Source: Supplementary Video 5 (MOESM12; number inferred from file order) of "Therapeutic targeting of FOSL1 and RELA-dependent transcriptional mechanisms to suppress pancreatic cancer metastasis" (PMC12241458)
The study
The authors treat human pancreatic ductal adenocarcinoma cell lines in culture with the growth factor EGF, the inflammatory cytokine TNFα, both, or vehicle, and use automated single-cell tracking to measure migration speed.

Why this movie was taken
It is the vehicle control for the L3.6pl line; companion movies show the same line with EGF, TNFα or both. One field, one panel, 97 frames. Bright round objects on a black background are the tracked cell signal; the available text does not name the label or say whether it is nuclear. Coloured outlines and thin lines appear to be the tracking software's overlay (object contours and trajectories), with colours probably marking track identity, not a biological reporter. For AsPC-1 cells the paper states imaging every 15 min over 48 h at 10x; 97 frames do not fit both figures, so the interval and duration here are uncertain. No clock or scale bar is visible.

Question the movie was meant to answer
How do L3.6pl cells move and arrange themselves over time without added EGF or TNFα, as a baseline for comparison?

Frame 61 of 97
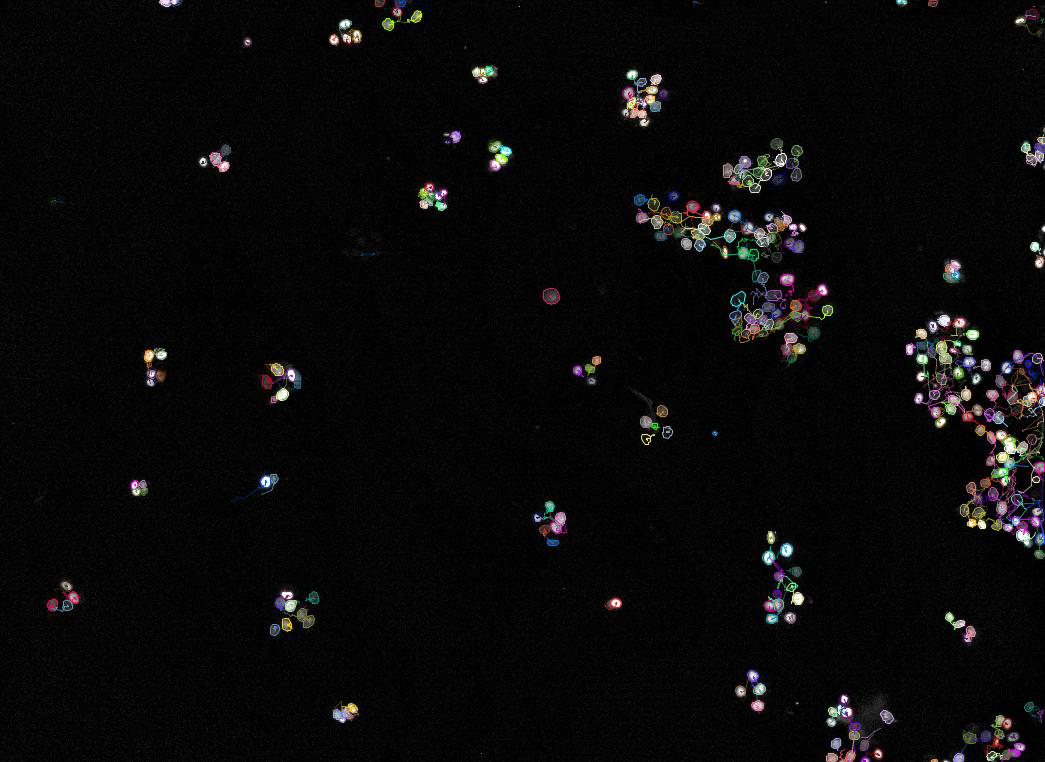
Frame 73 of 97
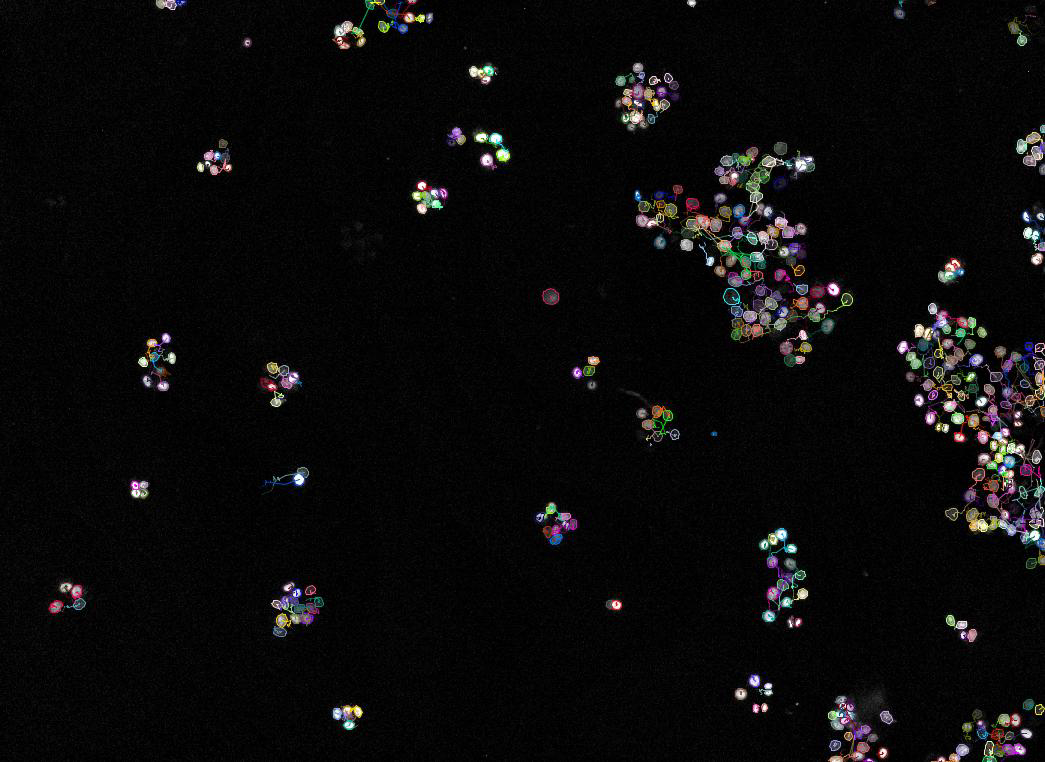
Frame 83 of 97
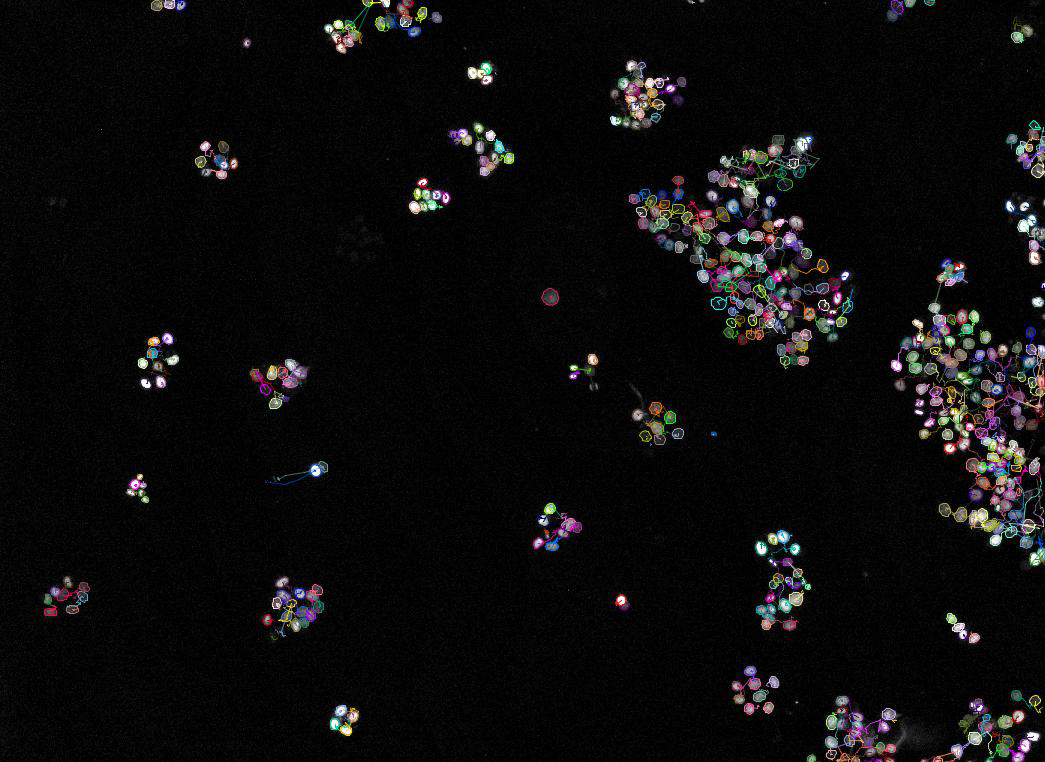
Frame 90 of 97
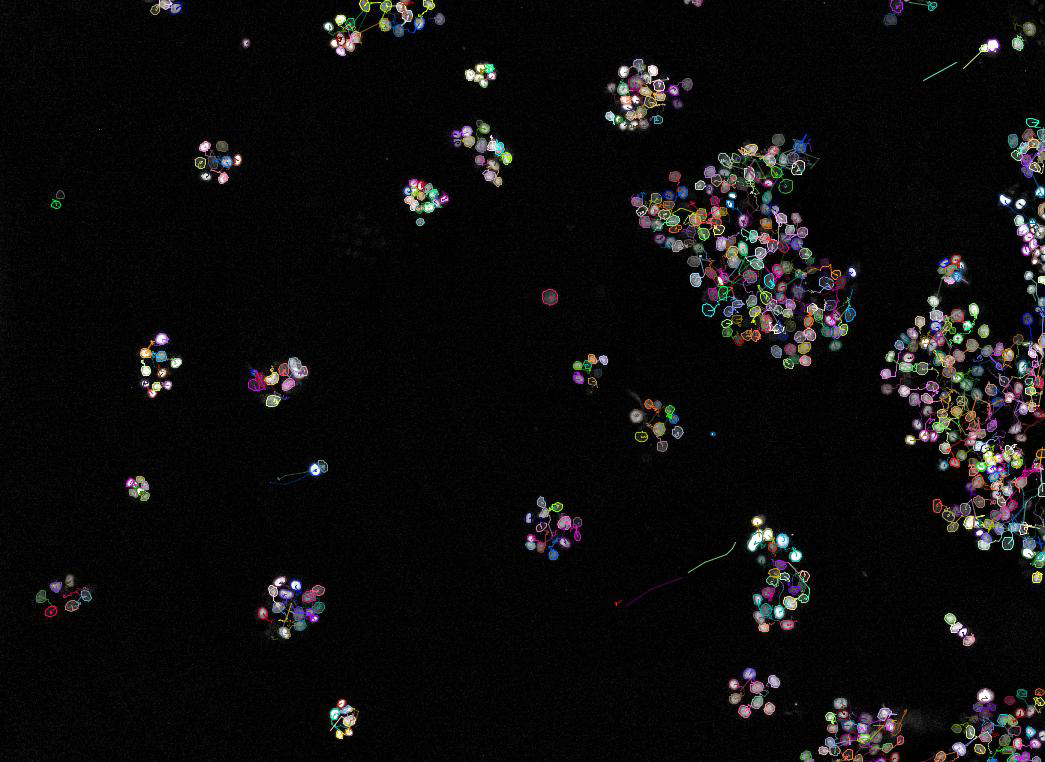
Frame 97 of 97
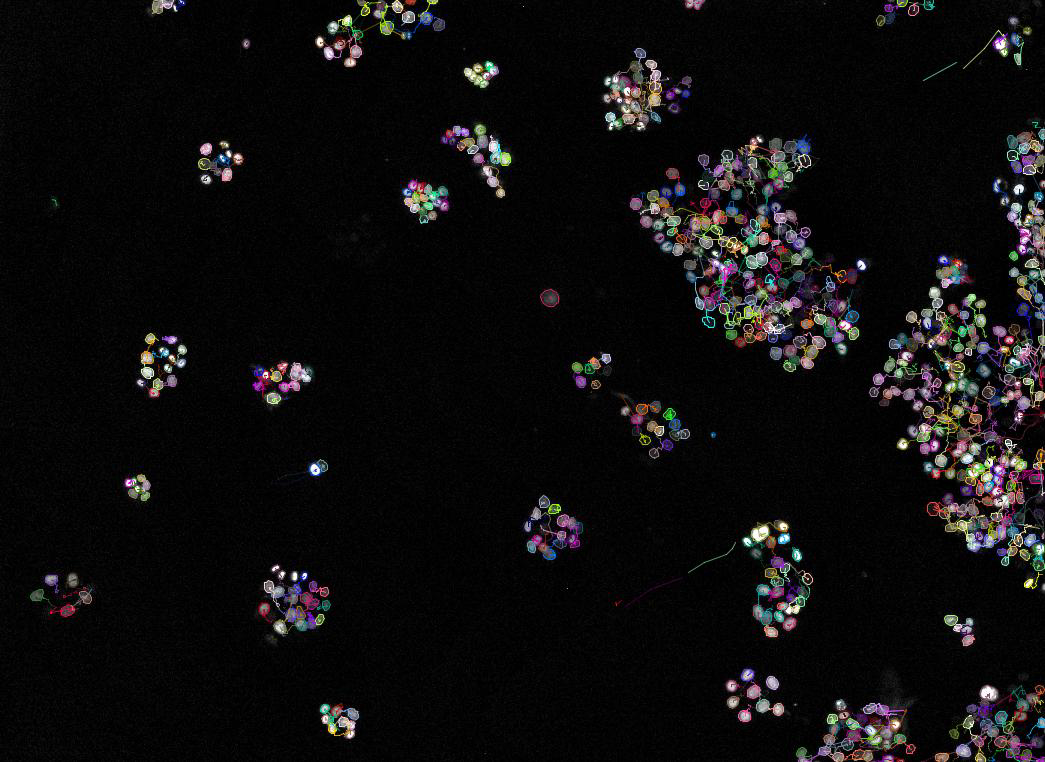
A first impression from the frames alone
A very bright compact cell stands out at the island tip for about ten frames before leaving the sheet. Seen: a conspicuously bright body sits at the upper tip of the mass from about frame 72. It separates near frame 86 and crosses nearly twenty nuclear diameters by about frame 91, with a small bright body beside it. Inference: brightening and compaction before release fit rounding and extrusion from a crowded epithelial sheet, either dying or alive, followed by drift or rapid travel. Live extrusion would be a route of single-cell dispersal without added EGF or TNFα. Its later attachment near another group makes survival worth testing.

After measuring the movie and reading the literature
A failed-looking division, then a bright body drifts off
In one event, a nucleus at the tip of a pancreatic cancer cell island seems to start dividing, turns into a very bright lobed body, and about twenty frames later lets go and travels too fast to be crawling; whether it was dying could not be tested.

Untested first: nothing here marks live or dead cells, other mitoses were not counted, and the release was not searched for in other movies. This is one event.

The bright body is real. It sits on the upper tip of the merged island, leaves near frame 86 and comes to rest near two cells in the upper right corner by frame 91. It is saturated from frame 67, so it stays about 19 frames, not ten.

Before that, a dim resident nucleus at the same spot becomes a narrow plate in frames 63-64 and two sets in 65-66, then a lobed, saturated mass. This reads as mitosis going wrong. Disc signal goes from about 12k to 40k in three frames, though overlay and neighbours contribute. The single comparison division gave two dim daughters, but its disc also rose, to 18.4k, when a brighter nucleus moved in, so it is a weak control. No bright body vanishes elsewhere in plane, and by eye no dim daughters remain afterwards. A floater settling from above focus is not ruled out; the one-frame jump and the third lobe favour it.

The journey is unlikely to be crawling. Steps of 51 and 70 px correspond to about 3.8 µm/min at an inferred 30 min interval, against roughly 0.1 µm/min for vehicle cells in Fig. 2F. A second loose body, about 450-500 px away, moves in overlapping frames at 27 degrees while this one moves at 29. Against one shared push: their speeds differ frame by frame, the second body first moved downward in frames 1-6, and some EGF-well bodies moved downward. Fast straight tracks appear in 3 of 3 other L3.6pl movies, mostly right or up-right by eye. Passive drift remains the best reading; its force is unknown.

So 'dying, then drift' is supported in part: drift well, dying by inference only. Crowding extrusion is not supported, since the cell sits at a free edge and starts from a mitotic figure. Live dispersal has no positive support, with only six frames after arrival.

The paper does not discuss detached bodies in the passages read, but Fig. S2E draws fragments of these tracks, and no filter for floaters was found. Any effect on speed statistics was not tested. The nearest opened paper, PMC10964716, shows detachment during abnormal mitosis in zebrafish; mitosis-linked and pancreatic extrusion are also published. What is left as new is one instance in this line. The finding is ordinary.

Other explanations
(1) Live extrusion from crowding, then survival: 10%. For: it detaches and stops beside another group. Against: free uncrowded tip, a mitotic figure first, compact to frame 97; but only 6 frames follow arrival. (2) Rapid active migration: about 5%. For: the heading bends and speed is uneven. Against: up to 69.6 px per frame; with about 1.65 µm per px from Fig. S2E and an inferred 30 min per frame, about 3.8 µm/min against roughly 0.1 µm/min for vehicle read from Fig. 2F. (3) A bright floating body landed on the tip at 65-67, stuck, and left, perhaps with the mitotic cell: 20%. For: one-frame jump 66-67, a third lobe, easy rotation. Against: brightening begins on the two chromatin sets in 65-66, no in-plane body vanishes, no daughters seen afterwards. Arrival from above focus is not excluded. (4) Viable mitotic shake-off with failed cytokinesis: about 10%. (5) Stage drift or splice: excluded for the tested frames by registration and smooth frame differences.

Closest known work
Nearest: PMC10964716 (opened, passages): in zebrafish mastl mutants, time-lapse shows cells detaching during abnormal mitosis and staying condensed, with mitotic death scored by hypercondensed nuclei. Same order of events; differs in embryo, mutant, in vivo. PMC6224566 (opened, passages): Src-transformed cells must enter mitosis to extrude and the larger apical part later dies; differs in that extrusion precedes spindle assembly. PMC4337653 (opened, passages): HPAF II pancreatic cancer cells extrude basally, some die, some survive; no mitotic start, no drift. PMC5431940 and PMC11187114 (abstracts only): drug-treated breast cancer cells float alive and can regrow or re-adhere, so floating need not mean death. PMC8184882 (abstract only): dye assay for nuclear condensation. Mitotic rounding, shake-off and mitotic death in culture are established knowledge. Left as new: only that one such event is visible in untreated L3.6pl cells.

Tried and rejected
Automated search for fast straight movers in all four L3.6pl movies recovers both known main-movie movers but gives many false links inside dense islands, with headings in all directions; its counts are not used. The stricter hop test gives 5 clean hops in the main movie (4 at 21-23 degrees, from two bodies; 1 downward), but in the EGF movie a mix that includes many downward hops, and in the TNFα and combined movies scattered headings, largely from dense areas. So a shared heading across wells rests on tracks picked by eye. Active migration and stage drift rejected; the first reader's start frame and ten-frame dwell rejected.

